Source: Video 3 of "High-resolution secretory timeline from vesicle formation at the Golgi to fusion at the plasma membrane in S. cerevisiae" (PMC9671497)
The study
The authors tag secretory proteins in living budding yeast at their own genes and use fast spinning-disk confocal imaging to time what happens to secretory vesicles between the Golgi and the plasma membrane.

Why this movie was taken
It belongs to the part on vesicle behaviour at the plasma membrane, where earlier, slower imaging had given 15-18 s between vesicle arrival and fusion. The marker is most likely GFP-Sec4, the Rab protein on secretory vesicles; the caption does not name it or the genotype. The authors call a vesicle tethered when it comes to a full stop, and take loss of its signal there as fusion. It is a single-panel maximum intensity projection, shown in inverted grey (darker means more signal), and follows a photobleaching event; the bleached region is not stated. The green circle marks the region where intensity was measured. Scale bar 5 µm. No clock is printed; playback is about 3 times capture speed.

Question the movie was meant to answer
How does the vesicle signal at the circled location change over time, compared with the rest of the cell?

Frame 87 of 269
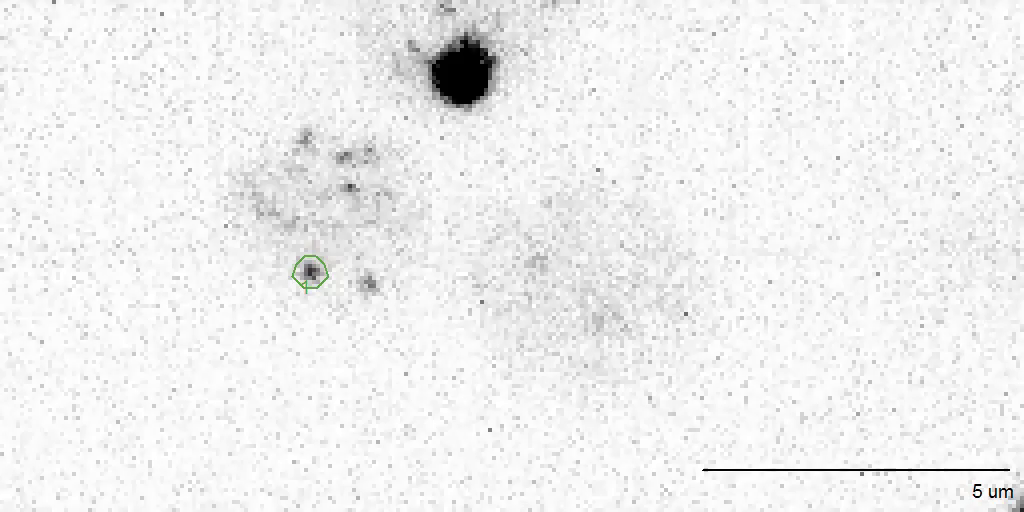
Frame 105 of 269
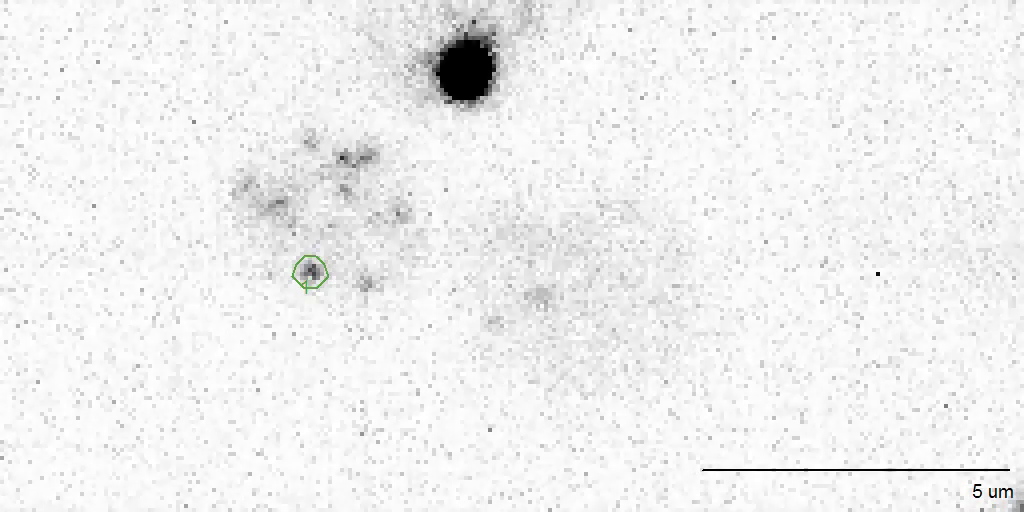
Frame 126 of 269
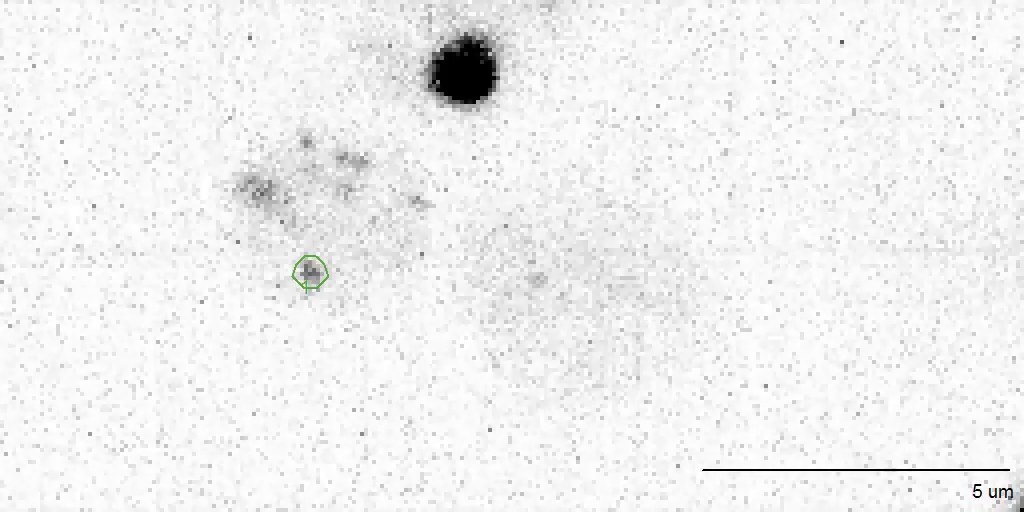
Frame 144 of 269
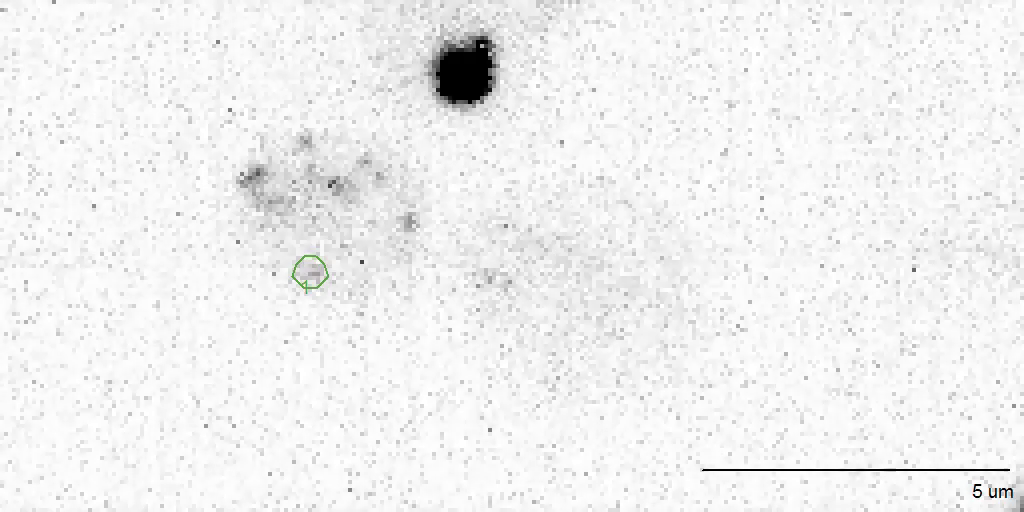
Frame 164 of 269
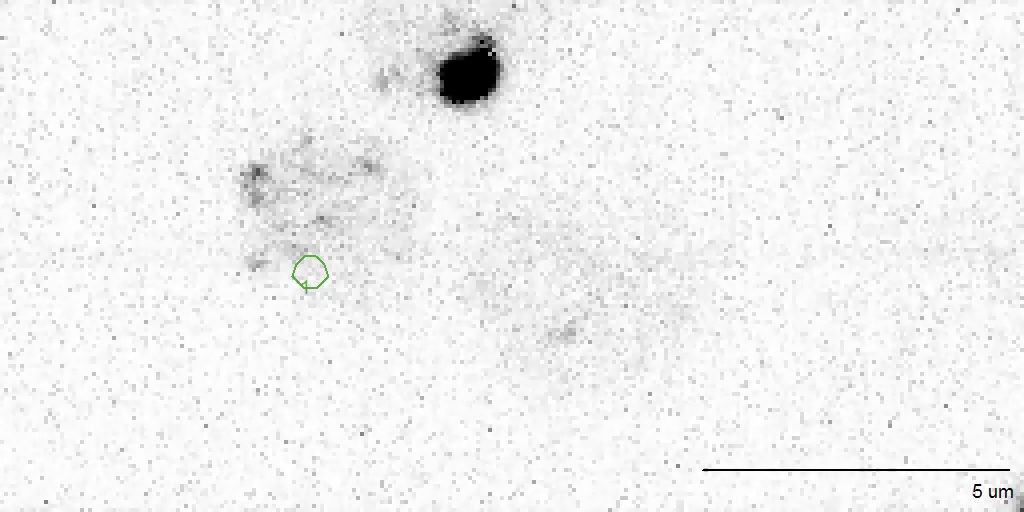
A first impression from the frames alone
A third stationary vesicle with a countable start and end was not timed in the notes. Seen: a faint compact spot is absent at 85, present at 87, recurs within about a pixel or two in sampled frames from 92 to 164, and is not distinct at 169. Its hold is roughly 77-84 frames, comparable to or a little longer than the circled spot. Inference: it is probably another tethered vesicle, giving an independent dwell in the same bud. It is faint, so identity between sampled frames is assumed.

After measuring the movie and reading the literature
One more vesicle docks for about 7.5 seconds
One faint spot near the edge of one yeast bud appears, stays put at steady brightness for about 7.5 seconds and then vanishes, which matches how this paper already describes a secretory vesicle that docks and fuses.

In this movie a yeast bud is bleached and refills with GFP-Sec4 vesicles. The first reader saw a faint spot near the bud edge, away from the circled site, that seemed to hold still for about 80 file frames. It is real and can be timed, but it is one event in one bud.

What could not be tested comes first. Only a projection is available, so drift in depth and contact with the membrane are unknown. There is no cargo-release marker, so taking loss of signal as fusion is the authors' assumption, which I share.

Without repeated frames there are 150 stacks. The signal is a near-square pulse from file frame 87 to 164, 44 stacks. In none of the 44 does it approach baseline, so the repeated-visits test set by the reader came out against repeated visits. The time axis of Figure 3B gives about 0.167 s per stack, hence about 7.4 s, or 7.7 s at the paper's usual rate.

Several measurements make it less tidy. A faint signal lies slightly nearer the rim one or two stacks earlier, so the spot is not wholly absent at frame 85. A weak tail follows the loss. The spot creeps about 1.3 pixels, within one vesicle diameter. A circle-sized region, as the reader proposed, gives poor contrast. The brightness step does not tell one vesicle from two, because other steps vary widely.

A smooth ramp fits the sideways creep better than a jump, but the other axis shows no preference. I therefore give two vesicles about 10%, and one tethered vesicle about 80%.

Controls behave: no track exceeds 10 stacks in the mother cell and none of 5 or more appears off-cell. Video 2 shows a similar pulse at the authors' marked vesicle. Video 1 turns in 3D and could not be used.

The event is ordinary. My tracker finds 26 stops of at least 10 stacks in this bud, 12% as long as this one, though only 3 of 9 checked are clean. The paper's mean is 5.02 s from 180 events, wild-type values reach about 9 s, and one plotted event lasts 7.89 s. Its Figure 3B plots only the circled site, so this spot is not shown as timed. Searches found nothing nearer than the source itself. What remains new is a single data point of a known kind.

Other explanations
1) Two vesicles at one site, in succession or together (about 10%). For: creep of 1.3 px, highest brightness late (44 at u84-87), and a step size at the upper end of the single steps at the circle. Against: no internal change point. In x a ramp fits better than the best single jump (residual 1.94 against 2.72); in y the two are equal (3.03 against 2.96), so this is weakened, not excluded. 2) Depth drift or undocking instead of fusion (about 7%). For: no planes available, tail of about 1 s. Against: flat plateau and a drop within one or two stacks; the tail may be a passing vesicle at x about 80, which is inferred. 3) A non-vesicular compartment (about 2%). Against: compact spot, ordinary dwell. 4) Noise or display artefact (under 1%). Against: off-cell and mother controls.

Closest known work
PMC9671497 (opened; source and nearest paper): same marker, strain type and behaviour, with a published single event of 7.89 s. What is left as new is only that this one spot in Video 3 is timed. PMC6277416 (opened, passages): mammalian exocyst; cites about 18 s tethering in budding yeast at about 1 s resolution and about 7.5 s for Sec8-RFP in mammalian cells; different cells and markers. PMC4833314 (opened, passages): docking times of Ypt3 puncta in fission yeast; different organism and Rab. Donovan and Bretscher 2015 and Alfaro 2011 were not opened and are known here only through the source.

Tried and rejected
Duplicate frames causing apparent stillness: rejected, 44 distinct stacks. Repeated departures and arrivals: rejected, no on-stack near baseline. Stage shift as the cause of the creep: rejected, other spots creep the other way. Using brightness to prove one vesicle: dropped, steps vary too much. Treating the 26 tracks as 26 tethers: dropped, only 3 of 9 checked are clean. Long tracks around the circle came from the drawn outline and label and were masked. Video 1 as a repeat: not usable; its first load failed for memory.

